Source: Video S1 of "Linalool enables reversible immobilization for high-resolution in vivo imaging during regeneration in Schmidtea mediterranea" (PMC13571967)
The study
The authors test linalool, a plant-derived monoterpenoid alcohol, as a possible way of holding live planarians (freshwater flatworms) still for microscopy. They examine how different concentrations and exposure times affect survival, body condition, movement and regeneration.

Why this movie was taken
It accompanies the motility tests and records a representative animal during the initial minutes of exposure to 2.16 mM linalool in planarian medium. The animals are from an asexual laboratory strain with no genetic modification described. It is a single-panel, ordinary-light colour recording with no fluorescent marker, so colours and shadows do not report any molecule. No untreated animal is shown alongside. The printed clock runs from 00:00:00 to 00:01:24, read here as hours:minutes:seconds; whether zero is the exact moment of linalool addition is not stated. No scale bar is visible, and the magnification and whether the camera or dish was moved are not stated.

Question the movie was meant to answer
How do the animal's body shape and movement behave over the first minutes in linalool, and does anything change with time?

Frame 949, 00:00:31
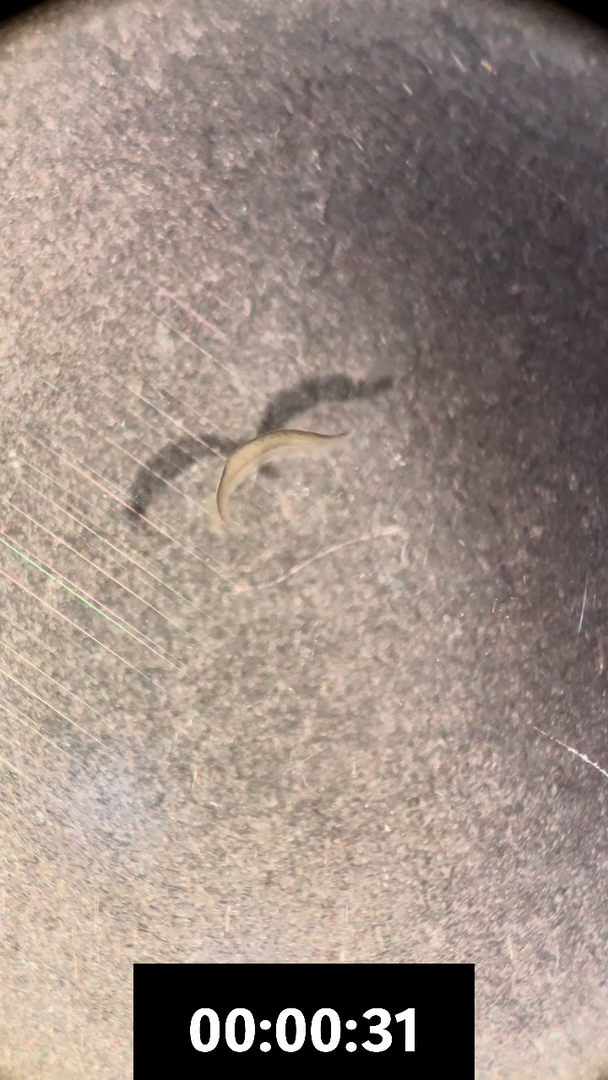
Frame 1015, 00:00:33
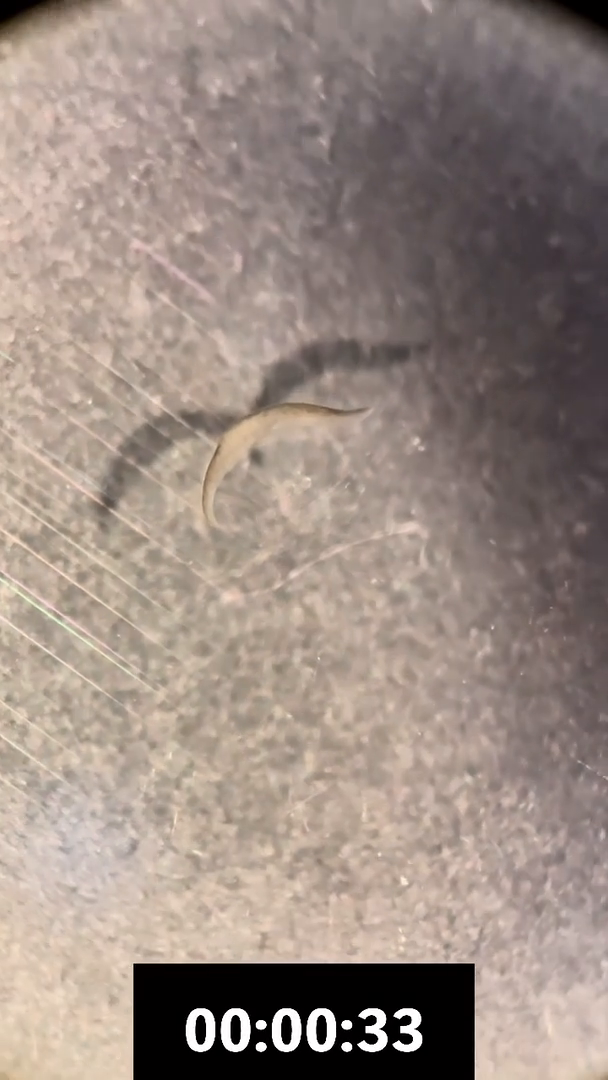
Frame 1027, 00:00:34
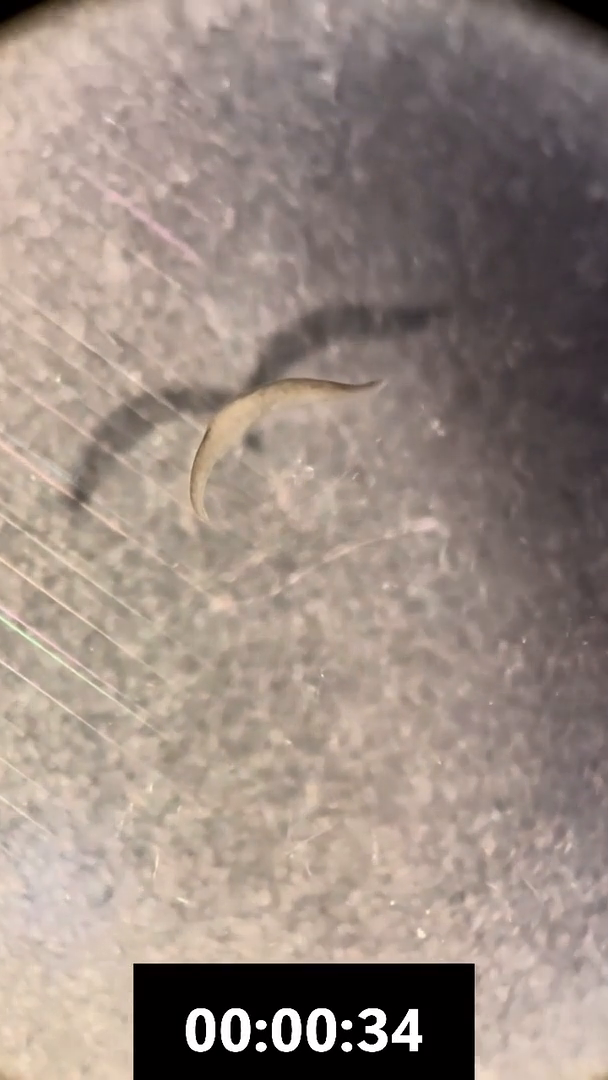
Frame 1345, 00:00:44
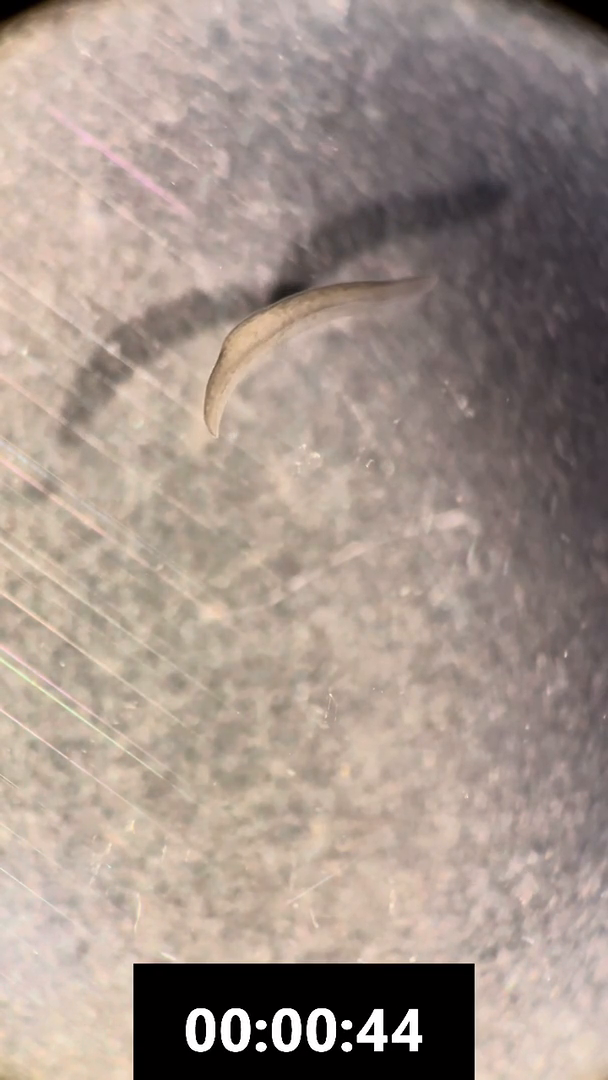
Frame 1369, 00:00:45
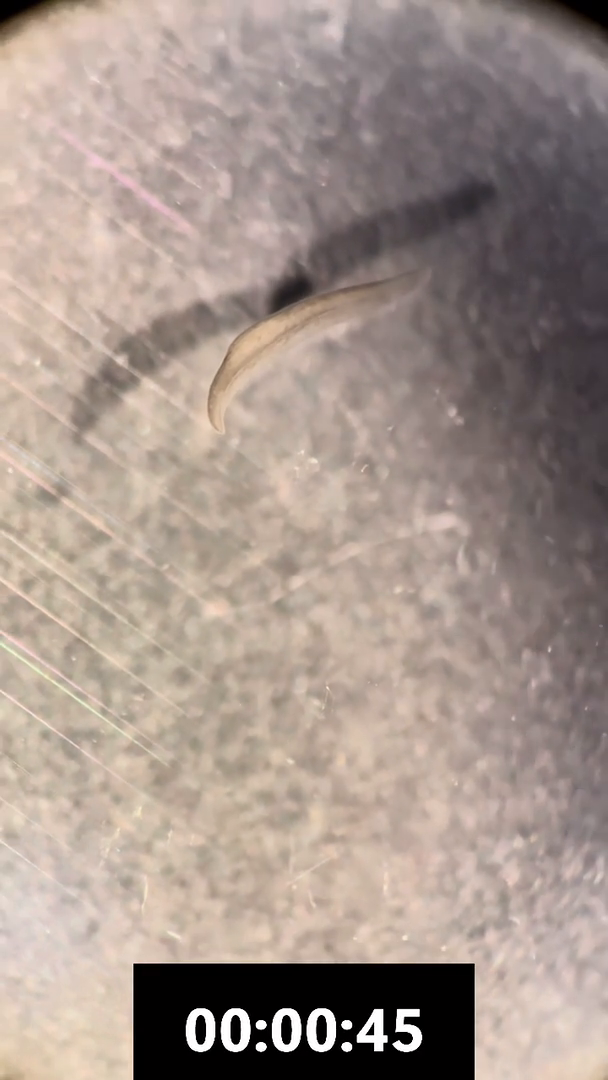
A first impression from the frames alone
Near-regular tail flexions every 3-4 s for over half a minute. Seen: my notes time tail hooks at about 25, 29, 32, 36, 39, 43, 47, 51, 54 and 58 s, intervals about 3.3-4.3 s. The tail tightens toward the concave side and reopens while the head half bends far less, and later hooks are mostly shallower. Inference: such regularity suggests an oscillator in the nerve cords or body-wall muscle, or repeated righting attempts, rather than random struggling. Chemical irritation of planarians is usually described as scrunching, which shortens the whole body rather than flexing the tail of a rolled worm. One worm and no control, so a link to linalool is unproven.

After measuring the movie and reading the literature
Sedated flatworm's tail flexes every 3.7 seconds
In one recording of one flatworm going under in linalool, the rear half hooks and reopens eleven times between 21 and 58 seconds at almost even 3.7-second intervals, a pace close to the published rhythm of this species' muscle-driven crawling; what sets the pace is untested.

This is one worm in one movie with no untreated animal, so nothing here shows that linalool causes the behaviour or where it arises.

A planarian placed in linalool uncoils, straightens, then rolls onto its side and begins to hook its tail. The first reader counted ten hooks by eye. I traced the body midline in every fifth frame and measured how sharply the rear half bends. All ten are real and an eleventh precedes them: 11 hooks from 21.3 to 58.1 s, 3.67 s apart on average, with an interval spread of 8-9%. Surrogate signals with the same short-term memory rarely or never look so regular, although the window was picked after the rhythm was seen. A second shape measure at a strict colour threshold recovers the same eleven hooks; at a loose threshold it misses two, and a third, blunter measure shows no rhythm. The front half bends too, but not in time. The dish or camera moved before four of ten hooks; before the other six the background was still or nearly so, and its motion has no matching period.

What sets the tempo is untested. In this species the muscular gait called peristalsis has been measured at 0.26 cycles per second, and an anandamide-induced form at 0.28; scrunching is quicker at 0.33-0.44. The hooks run at 0.27. I think it somewhat more likely than any single rival, about 40%, that the hooks are this ordinary rhythm expressed as bending in a worm that is tipped over. Against that, peristalsis changes body length and carries the worm forward, whereas here length changes little, no travelling wave was resolved, and by eye the worm hardly travels.

Righting is almost as likely, at about 35%. Hooking starts as the worm rolls onto its side and the rhythm ends as it rolls back. The hooks could be attempts to turn over, or lying on the side could let an existing rhythm show. Steady intervals during the roll-back lean slightly against righting as the timer. Later single bends, one of them large at 69 s, do not keep time. Drug-induced C-shapes are widely reported but described as chaotic and were not timed in what I read.

The source paper says animals show contractions and curling in the first two minutes and offers this video as the example; its text and Figure S1 neither time nor plot the movements. The nearest paper I opened has the tempo but not the posture. I therefore class this as a well-measured new case of a known kind. Filming untreated worms tipped on their side is the test that would decide between righting and a drug effect.

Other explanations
(1) Repeated righting attempts, about 35%. For: the first hook coincides with the roll onto the side, frames 631-651, and the rhythm ends as the dorsal side and eyes return to view. Against: intervals hardly change during the roll-back (44-58 s). Missing test: untreated worms tipped on their side. Righting could also gate a gait rhythm; the two are not exclusive. (2) Drug-induced paroxysm or C-shape, about 15%. For: the paper reports contractions and curling within 2 min; C-shapes are common drug responses. Against: described as chaotic with no timing given. (3) Passive sway, pushing, camera or clock artefact, under 5%: 6 of 10 hooks came with a still or nearly still background, no background periodicity. (4) Chance regularity or another cause, about 5%: surrogate tests are against chance, but this is one animal and a window chosen after viewing.

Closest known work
Nearest: PMC6894859 (opened): same species, oscillatory muscle gaits with tabulated frequencies, peristalsis 0.26 and anandamide 0.28 cycles/s, the same tempo as here. What is left as new: evenly timed one-sided flexion of the rear half in a side-lying worm in linalool, without the length cycle of a gait. PMC9362985 (opened): review of postures (C-like, screw, tail twist, peristalsis, scrunching), most undefined; no timing of C-shapes in the passages read. PMC11094297 (opened): C-shapes and tail swings at low levels in AITC; such gaits called relatively chaotic. PMC6273381 (opened): C-like and other postures of about 1 s counted over 5 min in cholinesterase inhibitors, Dugesia tigrina; no interval regularity. PMC11879593 (opened): in D. japonica the tail contracts and the head turns on local stimulation; regional difference, no rhythm. PMC6812832 (opened): linalool in Hydra, contraction bursts cease over minutes; no comparable rhythm seen. PMC3001876 (opened): ethanol immobilisation, twisting and stretching, no timing. Cochet-Escartin 2015, the original gait paper, was not reachable; its values come from PMC6894859. Searches on righting and headless rhythm found nothing relevant.

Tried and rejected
Dish or camera movement as the pacer: rejected, though movement preceded 4 of 10 hooks. Spliced or repeated frames: none found at 5-frame sampling. Head-half rhythm: none. Travelling wave: not resolvable. Strong whole-body shortening as in scrunching: not found. Rhythm after 59 s: not found. Solidity as a second bend metric: shows no rhythm. Claim of a smooth fade in strength at constant tempo: dropped, since amplitudes are uneven and a large bend follows at 69 s. Order: the source text was opened alongside the early measurements, before the curvature traces were made.

